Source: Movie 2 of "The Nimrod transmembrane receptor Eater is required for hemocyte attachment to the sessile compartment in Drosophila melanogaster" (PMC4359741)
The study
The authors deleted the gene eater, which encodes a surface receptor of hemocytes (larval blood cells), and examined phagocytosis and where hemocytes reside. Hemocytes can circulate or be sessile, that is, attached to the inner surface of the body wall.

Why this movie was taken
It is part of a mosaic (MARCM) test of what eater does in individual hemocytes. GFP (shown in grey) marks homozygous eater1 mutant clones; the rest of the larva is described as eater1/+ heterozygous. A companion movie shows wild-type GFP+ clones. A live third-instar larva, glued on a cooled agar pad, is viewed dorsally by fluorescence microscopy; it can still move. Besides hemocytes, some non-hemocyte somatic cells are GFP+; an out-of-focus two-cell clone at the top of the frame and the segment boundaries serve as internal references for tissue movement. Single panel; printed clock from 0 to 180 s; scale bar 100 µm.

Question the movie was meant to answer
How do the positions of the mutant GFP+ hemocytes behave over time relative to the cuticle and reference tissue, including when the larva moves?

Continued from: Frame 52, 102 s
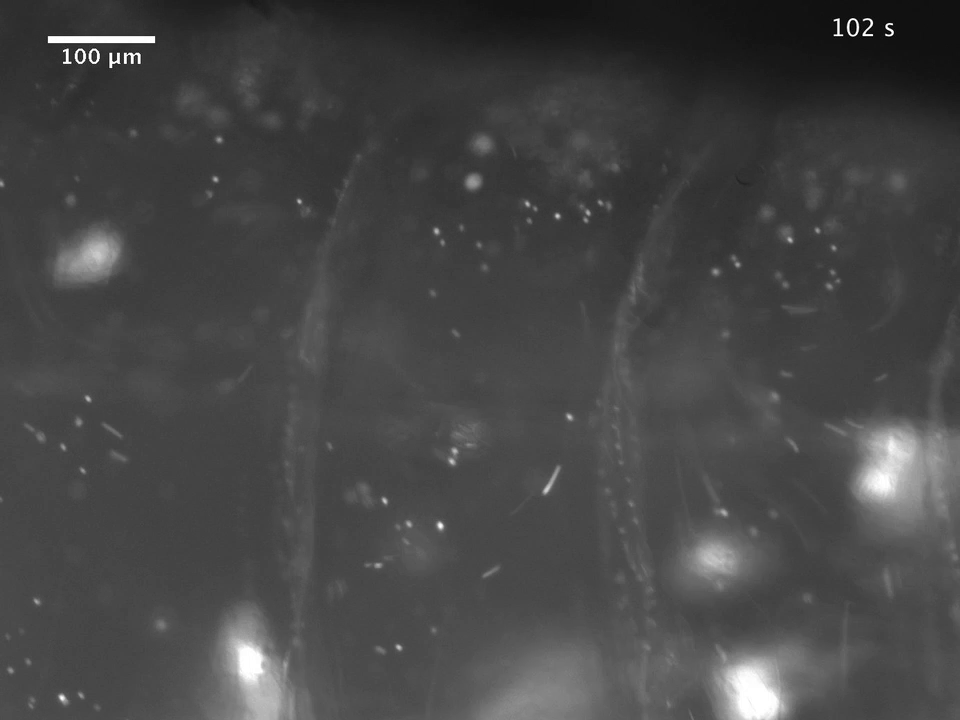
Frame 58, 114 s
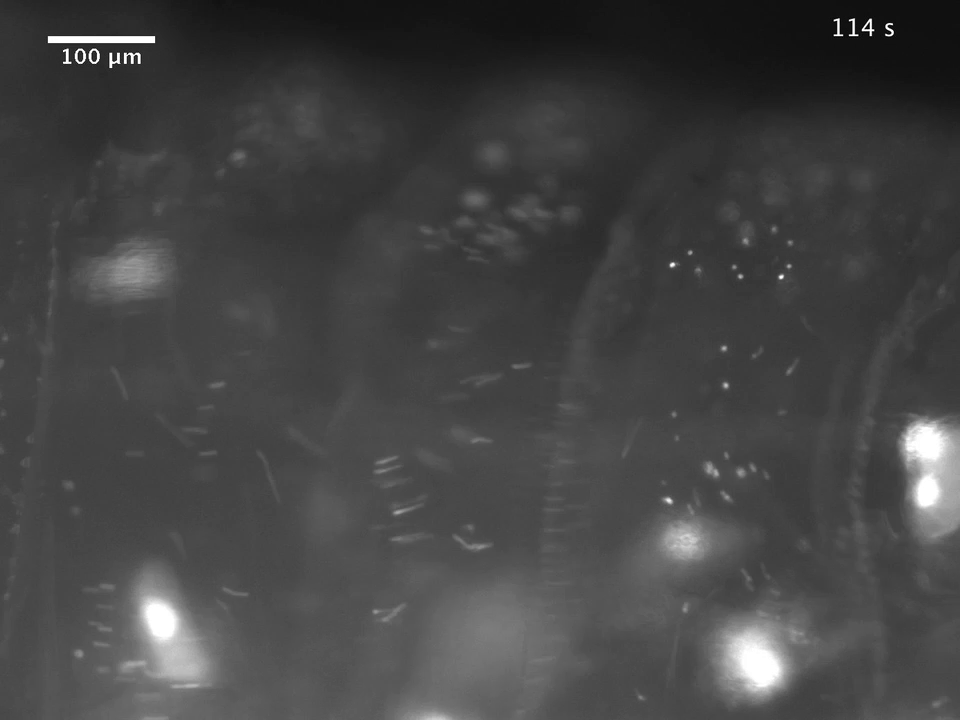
A larger stroke drives the viscera lengthwise inside the body wall, and a contraction wave then reaches the middle segment from the left one. By 104 s the lower left clone and the single right-hand clone slide about 125-150 µm away from the left segment, then return over 106-110 s. Their similar travel suggests the internal mass moving nearly as a unit, as in the visceral piston phase of larval crawling, when the gut moves ahead of the surrounding tissues (PMC4959844). Mutant hemocytes mix during this stroke: lower middle cells lose their 102 s pattern, and about ten form a new group beside the single clone by 110 s.

The left segment is short, about 210 µm, at 112 s and re-lengthens by 114 s, while the middle one shortens from about 330 µm at 110 s to 200 µm. This wave runs opposite to the one at 44-50 s, so the larva can drive fluid either way along the body. At 114 s denticles and many hemocytes smear along the same axis, so those streaks mostly report wall and tissue moving together; steeper left-segment streaks still indicate flow. The new group holds its pattern although the far boundary moves about 45 µm, so holding again need not mean wall adhesion. The row beside the two-cell clone bunches and spreads without dispersing, still consistent with trapping or attachment.

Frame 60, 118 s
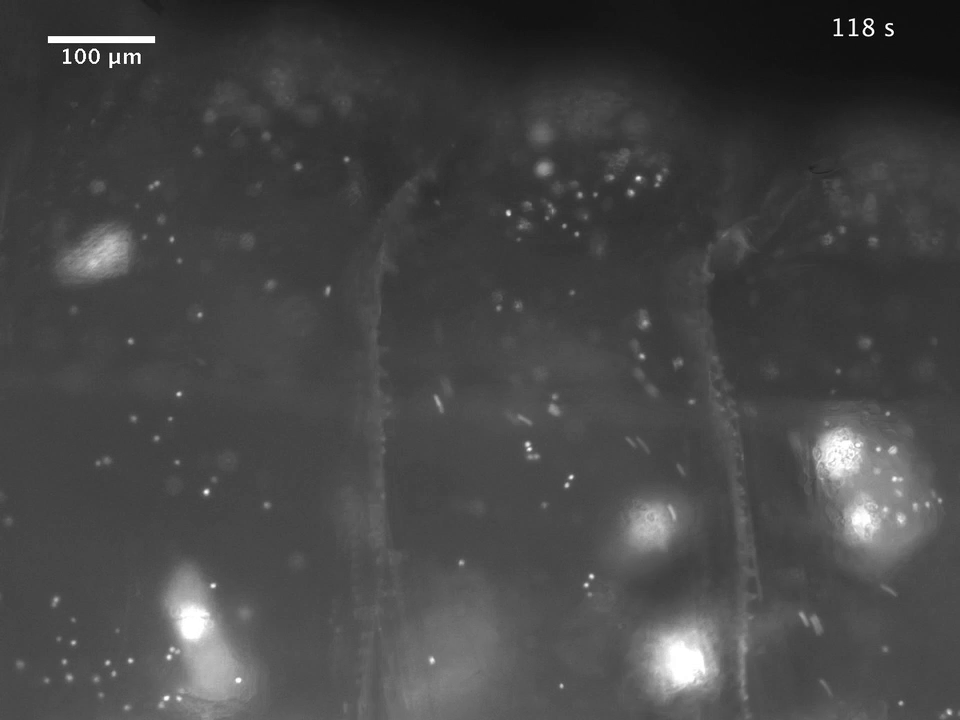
The contraction passes from the middle segment into the right-hand one, and the body wall travels opposite to the organs beneath it. As the middle segment re-lengthens from about 200 to 325 µm, its right-hand boundary moves roughly 140 µm, while the single clone, large clone and bright pair slide 30-70 µm the other way. The boundary has crossed over the first two, so they now lie beneath the middle segment, which again fits internal tissue such as fat body rather than epidermis. The right-hand segment is briefly shortened to about 165 µm at 116 s.

Mutant hemocytes follow no single reference. The group beside the single clone streaked away at 116 s; about ten cells now lie over or beside the bright pair, perhaps some of the same ones. Shorter oblique streaks show the flow persisting after the wall slows. By contrast, about twenty left-segment cells, five in its middle and some fifteen in the lower left group, keep their pattern from 116 to 118 s and shift together by about 33 µm, compared with about 20 µm for the nearby boundary. That calmer interval cannot distinguish weak attachment from slow fluid.

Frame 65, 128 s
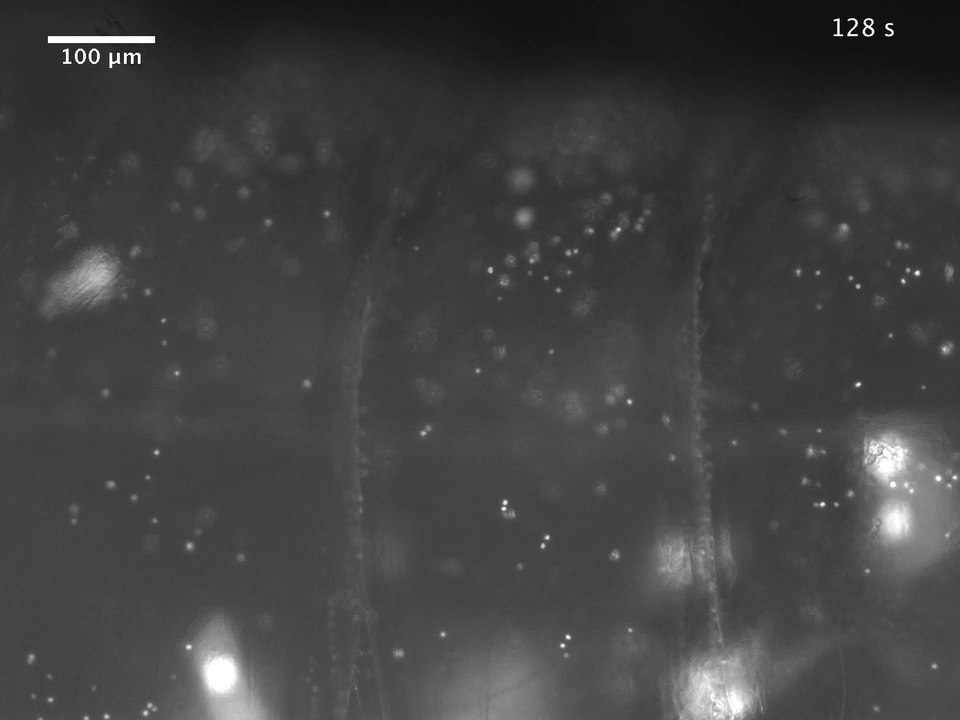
The larva is settling after its contraction: the body wall relaxes, hemolymph flow dies down over 120-124 s, and the viscera drift back slowly. The wall shifts about 55 µm, mostly by 122 s. Meanwhile the lower left and single clones slide about 45 µm past it toward the right-hand segment over the full 10 s, far slower than the earlier strokes. Round, droplet-like outlines in the bright pair again favour fat body.

In the left and middle segments, many mutant hemocytes, including two trios and a pair, keep their spacing and travel with the wall and the two-cell clone, not with the fat body. They may be weakly held, but a layer of slow fluid dragged along by the wall would do the same, and earlier lulls ended in scrambling.

Around the bright pair, where flow persisted at 120 s, the hemocytes are rearranged. A new group settles on the side nearer the middle segment and barely moves after 124 s, so those cells acquired their places only recently.

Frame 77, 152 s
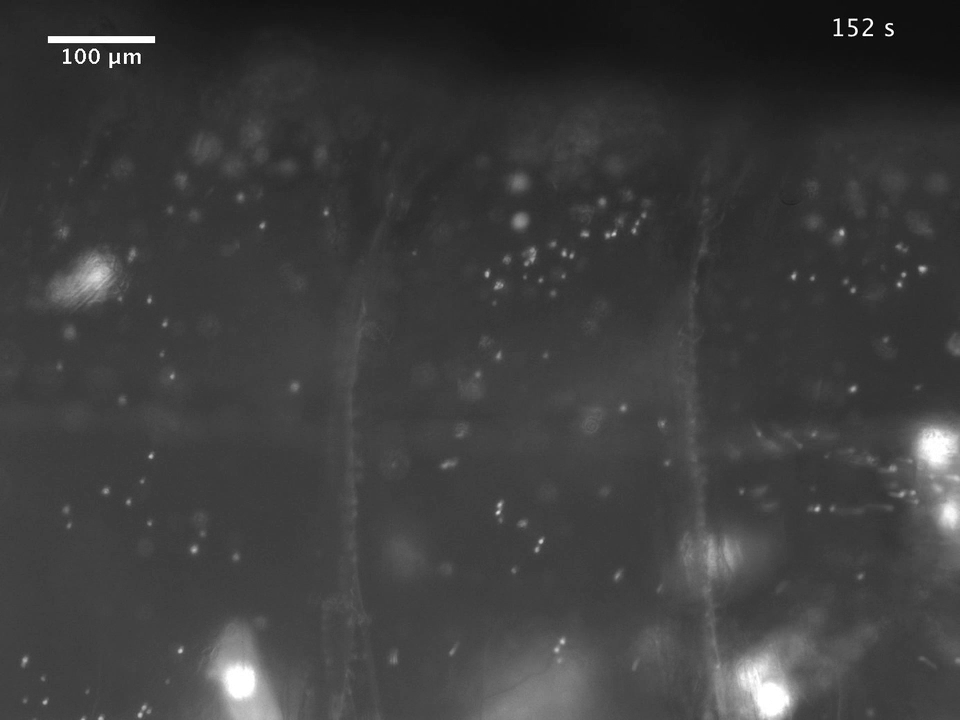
The larva rests for about 20 s before hemolymph starts moving again, so this interval shows how well eater1 mutant hemocytes hold their places without strong flow. The organs finish settling by about 132 s, the bright pair sliding some 35 µm farther from the middle-segment boundary. The wall moves only slightly. The two neighbouring hemocytes on the near side of the pair stay with the wall rather than following the sliding clones. Most cells then keep their spacing until 148 s, with slight rearrangement and a few newly visible cells beside the bright pair.

By 152 s hemocytes there streak mainly lengthwise while the boundary stays nearly fixed, so fluid is probably being pushed by contraction elsewhere. Again, long stillness failed to show firm attachment. The same two cells hold within a few micrometres although their nearest neighbour streaks away, suggesting weak attachment, trapping or very local shelter. The upper middle group and most left-segment cells also keep their patterns, but flow there seems weaker, making them a poorer test.

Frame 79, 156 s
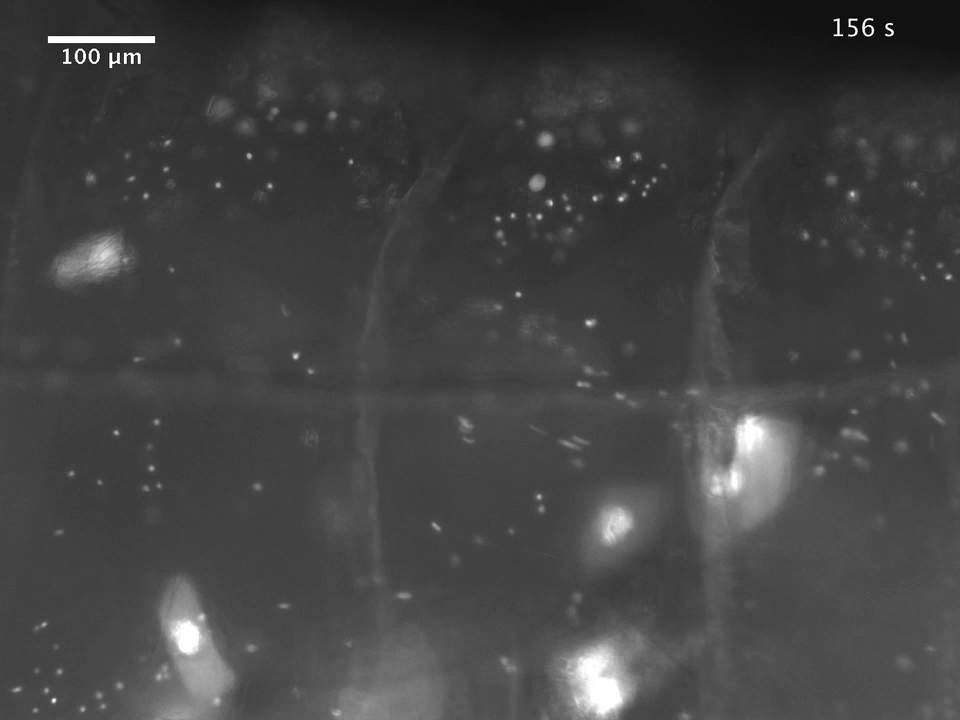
The viscera surge toward the left segment under a body wall whose middle segment keeps its length, so the push probably comes from contraction beyond the right-hand segment. The slide starts modestly and speeds up after 154 s. The bright pair travels about 180 µm and passes under the boundary, the single clone about 95 µm and the lower left clone about 65 µm, so the internal tissue is again compressed from one side. The wall itself shifts sideways by some 30-40 µm, probably a slight roll.

Mutant hemocytes scatter where the organs sweep past: the lower middle trio loses its pattern, streaks cross that area, and the two cells that held at 152 s cannot be picked out with confidence. The long-lived row beside the two-cell clone comes through with its right-hand chain of three or four cells still evenly spaced, shifting about 20 µm per 2 s with the clone and the wall while the organs slide much farther below. This keeps attachment or shelter there open. Other cells of the upper middle group rearrange slightly, and several left-segment cells broadly keep their spacing and follow the wall, so they too remain candidates for weak holding or shelter.

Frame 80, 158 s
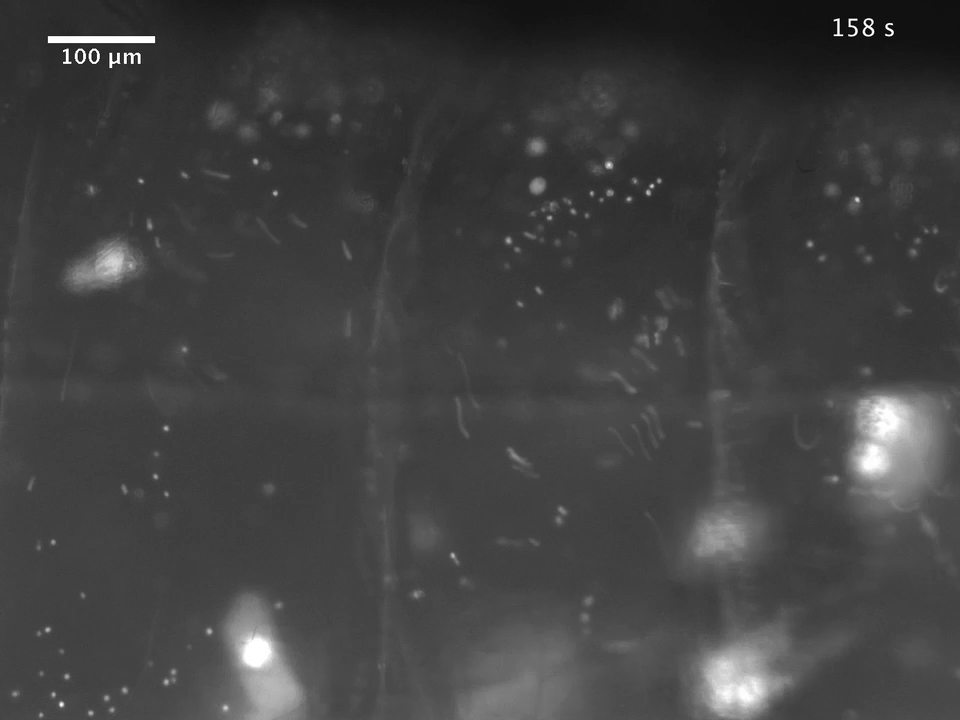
The viscera recoil toward the right-hand segment, reversing most of the surge in 2 s while the body wall shifts only about 10 µm. The bright pair slides back about 130 µm of its earlier 180 µm and clears the boundary. The single clone returns about 100 µm and the lower left clone about 65 µm. This graded rebound fits pressure from the far side being released, letting compressed fat body spring back.

Hemolymph turns with the organs: mutant hemocytes trace hooked paths near the bright pair and parallel curved streaks in the middle segment, as cells in swirling fluid would. Streaks now cross the upper left segment too, so the earlier calm there did not show that those cells were attached.

The row beside the two-cell clone still keeps its spacing and its place next to the clone while cells stream past lower in the same segment. The upper middle band beside it persists, but with short streaks and rearranged neighbours. A lower left-segment column, the lower left group and one lower middle pair still follow the wall as the clones slide past, consistent with weak holding or a slow near-wall layer.

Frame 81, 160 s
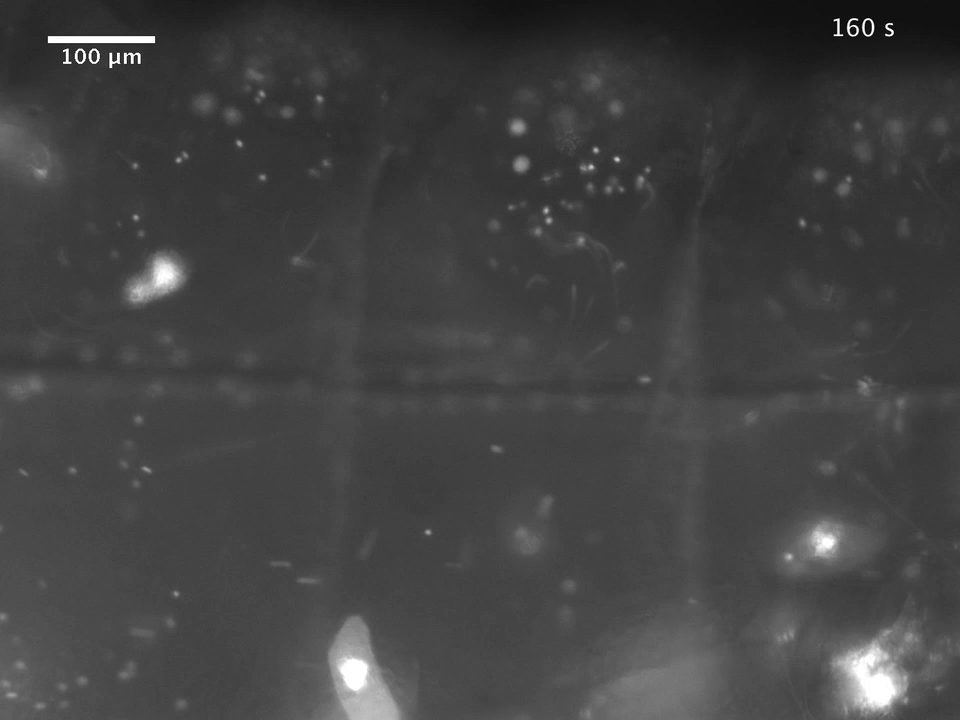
The viscera keep driving toward and beyond the right-hand segment while the body wall moves the other way, so release of compression can no longer explain the whole return. The lower left and single clones, already back from the earlier surge, travel another 90 µm or so. The large clone moves roughly 130 µm, the bright pair leaves the field, and another clone enters behind them. Contraction beyond the left segment may now be pushing the organs, because the middle segment only slides about 25-40 µm and keeps its length.

Looping streaks replace the oblique ones in the middle segment, so mutant hemocytes there are still swirling. The row beside the two-cell clone, intact at 158 s, now loses its pattern, with cells streaking off its free end, and the upper middle band rearranges further; even cells that stayed put for minutes were therefore not all firmly fixed. Yet the left-segment column, the lower left group and four upper left cells roughly keep their spacing and move with the wall, opposite to the fat body. They are therefore not riding on those organs, though weak adhesion or a slow near-wall layer remains possible. The blurred boundaries indicate a depth change, which could hide other cells.

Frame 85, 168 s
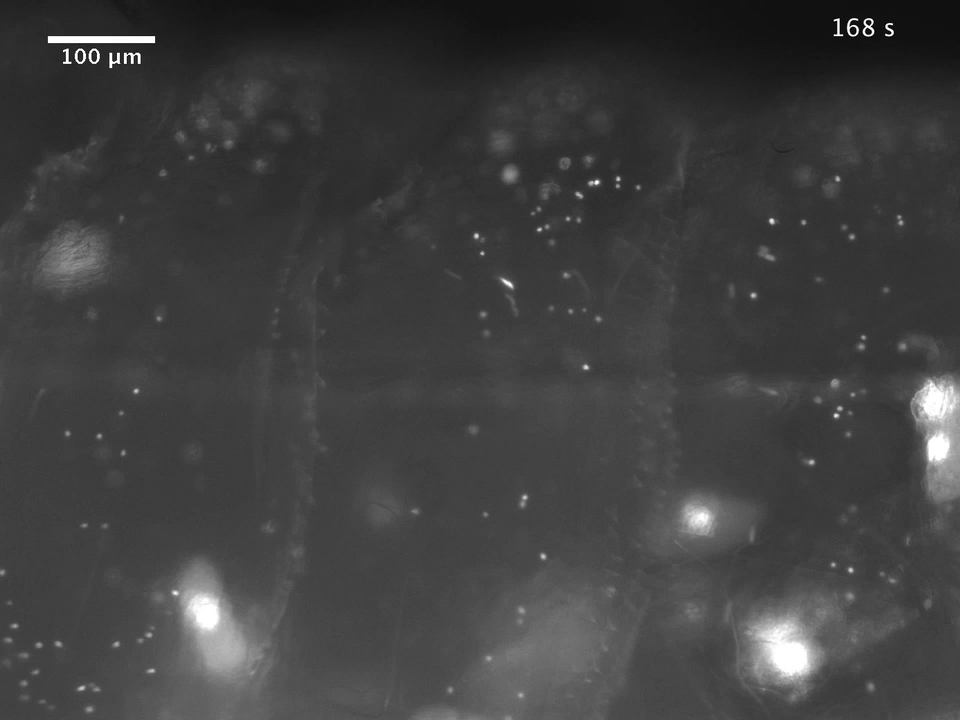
The viscera reverse again and slide back toward the left segment, probably as pressure from beyond that side is released. They drift about 10-20 µm onward until 162 s, return fastest between 164 and 166 s, then slow. The lower left clone travels about 150 µm and passes beneath the segment boundary, the single clone about 120 µm and the large clone about 90 µm, while the bright pair re-enters the field. The wall shifts less, about 30-50 µm at the left boundary, and by 168 s its upper left part folds, perhaps as another contraction begins.

At 166 s mutant hemocytes still streak obliquely beside the bright pair; by 168 s about ten sharp cells rest there, so flow has subsided locally, although returning focus reveals some. The upper middle band has rearranged again and a bright cell streaks below it. Several left-segment cells and a lower middle pair roughly keep their spacing over 166-168 s despite the clones' slide, but this is too brief and too calm to show adhesion.

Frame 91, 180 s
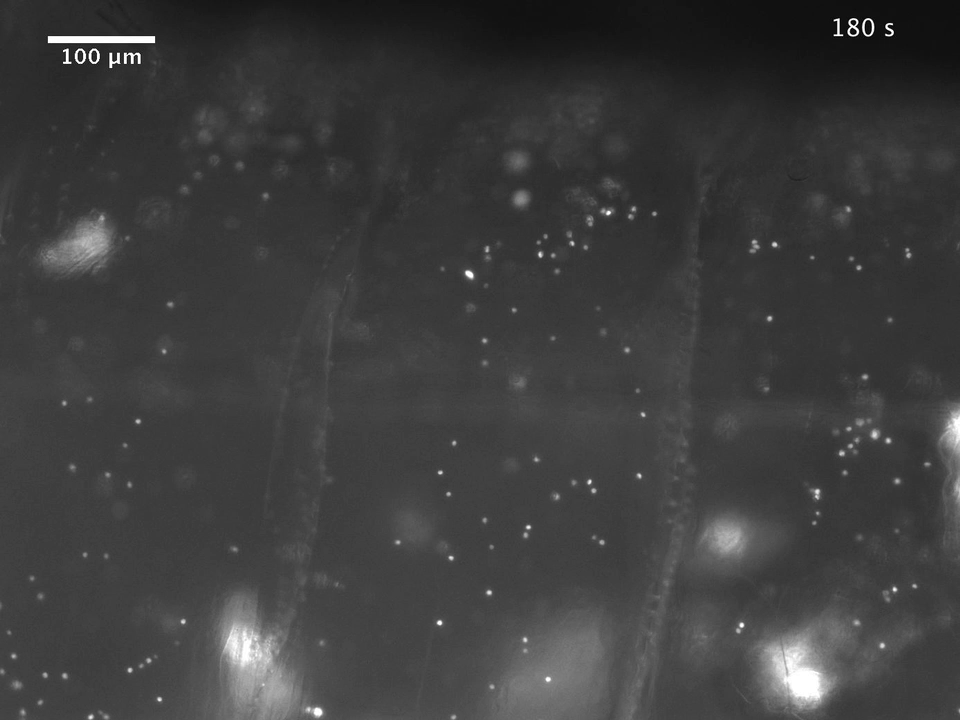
The larva settles into another rest, and the mutant hemocytes drop out of the fading flow into partly new positions. The folded upper left wall smooths out by 170 s as the wall shifts about 30 µm sideways, probably muscle relaxation. The lower left clone slides about 50 µm, mostly early, then slows.

At 170 s hemocytes still streak steeply through the lower middle segment and near the bright pair. By 172 s the streaks are gone, and more than a dozen newly visible cells rest there, nearly fixed until 180 s. Because some had just been moving, this stillness again shows quiet fluid rather than firm adhesion. The left-segment cells, the upper middle band and a lower middle pair largely keep their spacing and shift with the wall, so weak holding or a slow near-wall layer remains possible.

Over the movie, many mutant cells were repeatedly displaced and resettled, consistent with hemocytes needing their own Eater for stable attachment. The wild-type clones are the necessary comparison.

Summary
Larval hemolymph is stirred here mainly by bursts of body movement, and hemocytes without a firm hold are moved whenever it flows. The eater1 mutant cells began scattered across three segments and held nearly still until 34 s. They streaked at 36 s, before any marked shortening of the wall in view. A contraction wave then ran from the right-hand to the left segment (44-50 s), shortening the middle one by more than a third, and left the cells rearranged. Further contractions and lulls followed, including a wave in the opposite direction at 112-116 s. Between waves, internal tissue, probably fat body, often slid lengthwise beneath a less mobile wall: about 100 µm at 56 s, 125-150 µm at 104 s, and up to 180 µm at 156 s before rebounding. Quiet spells (76-86, 132-148, 172-180 s) let cells stop in partly new places. Muscle contraction, some of it outside the field, probably pushed both fluid and organs. Some groups followed the wall through several strokes.

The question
Most mutant hemocytes did not keep lasting positions relative to the cuticle. They were still while the larva rested, then were displaced when it moved and stopped elsewhere. When small patches of wall are aligned, the arrangement matches no better than a scrambled one across a bout of movement (34 to 76 s, 31% against 31%; 150 to 180 s, 25% against 25%), but matches well within a lull (132 to 150 s, 67% against 31%). Streaks crossing a sharp or nearly fixed wall rule out simple tissue movement. In the companion wild-type movie, about half of the GFP+ points still match after three minutes (49% against 27% scrambled), even across a large body shift at 164-180 s. That supports a requirement for Eater in the hemocyte itself, with the caution that the wild-type larva moved less. Other work finds that eater1 larvae lack sessile hemocytes altogether (PMC6852320). The answer is clear for the population and partial for single cells, since focus changes and 2 s sampling break tracks.

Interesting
Some GFP+ cells seem partly retained. In the upper right-hand group a close pair lies within about 25 µm of the same place, relative to a mark on the cuticle, in lulls from 34 to 180 s, and its neighbours keep much the same pattern from 58 to 114 s. The row beside the two-cell clone survived until 158 s and broke up at 160 s. Residual adhesion, a sheltered pocket, or small non-hemocyte clone cells could explain this; I am moderately sure of the retention, not its cause. Inert beads and a hemocyte-specific marker would separate these, since beads should stay only in shelter.

Hemolymph in this region almost stops between body movements, so the dorsal vessel may contribute little to local flow. I am fairly sure of the lulls, less of the reason. Bead tracking alongside heart imaging, with muscles or heart silenced, would test it.

Internal tissue slides with displacement often graded along the body, and may work as a piston that mixes hemocytes. In crawling larvae the gut moves ahead of the body wall in a visceral piston phase (PMC4959844). The sliding is clear; its role in mixing is a guess. A fat-body marker, a muscle calcium reporter and hemocyte tracking would show which movement comes first.

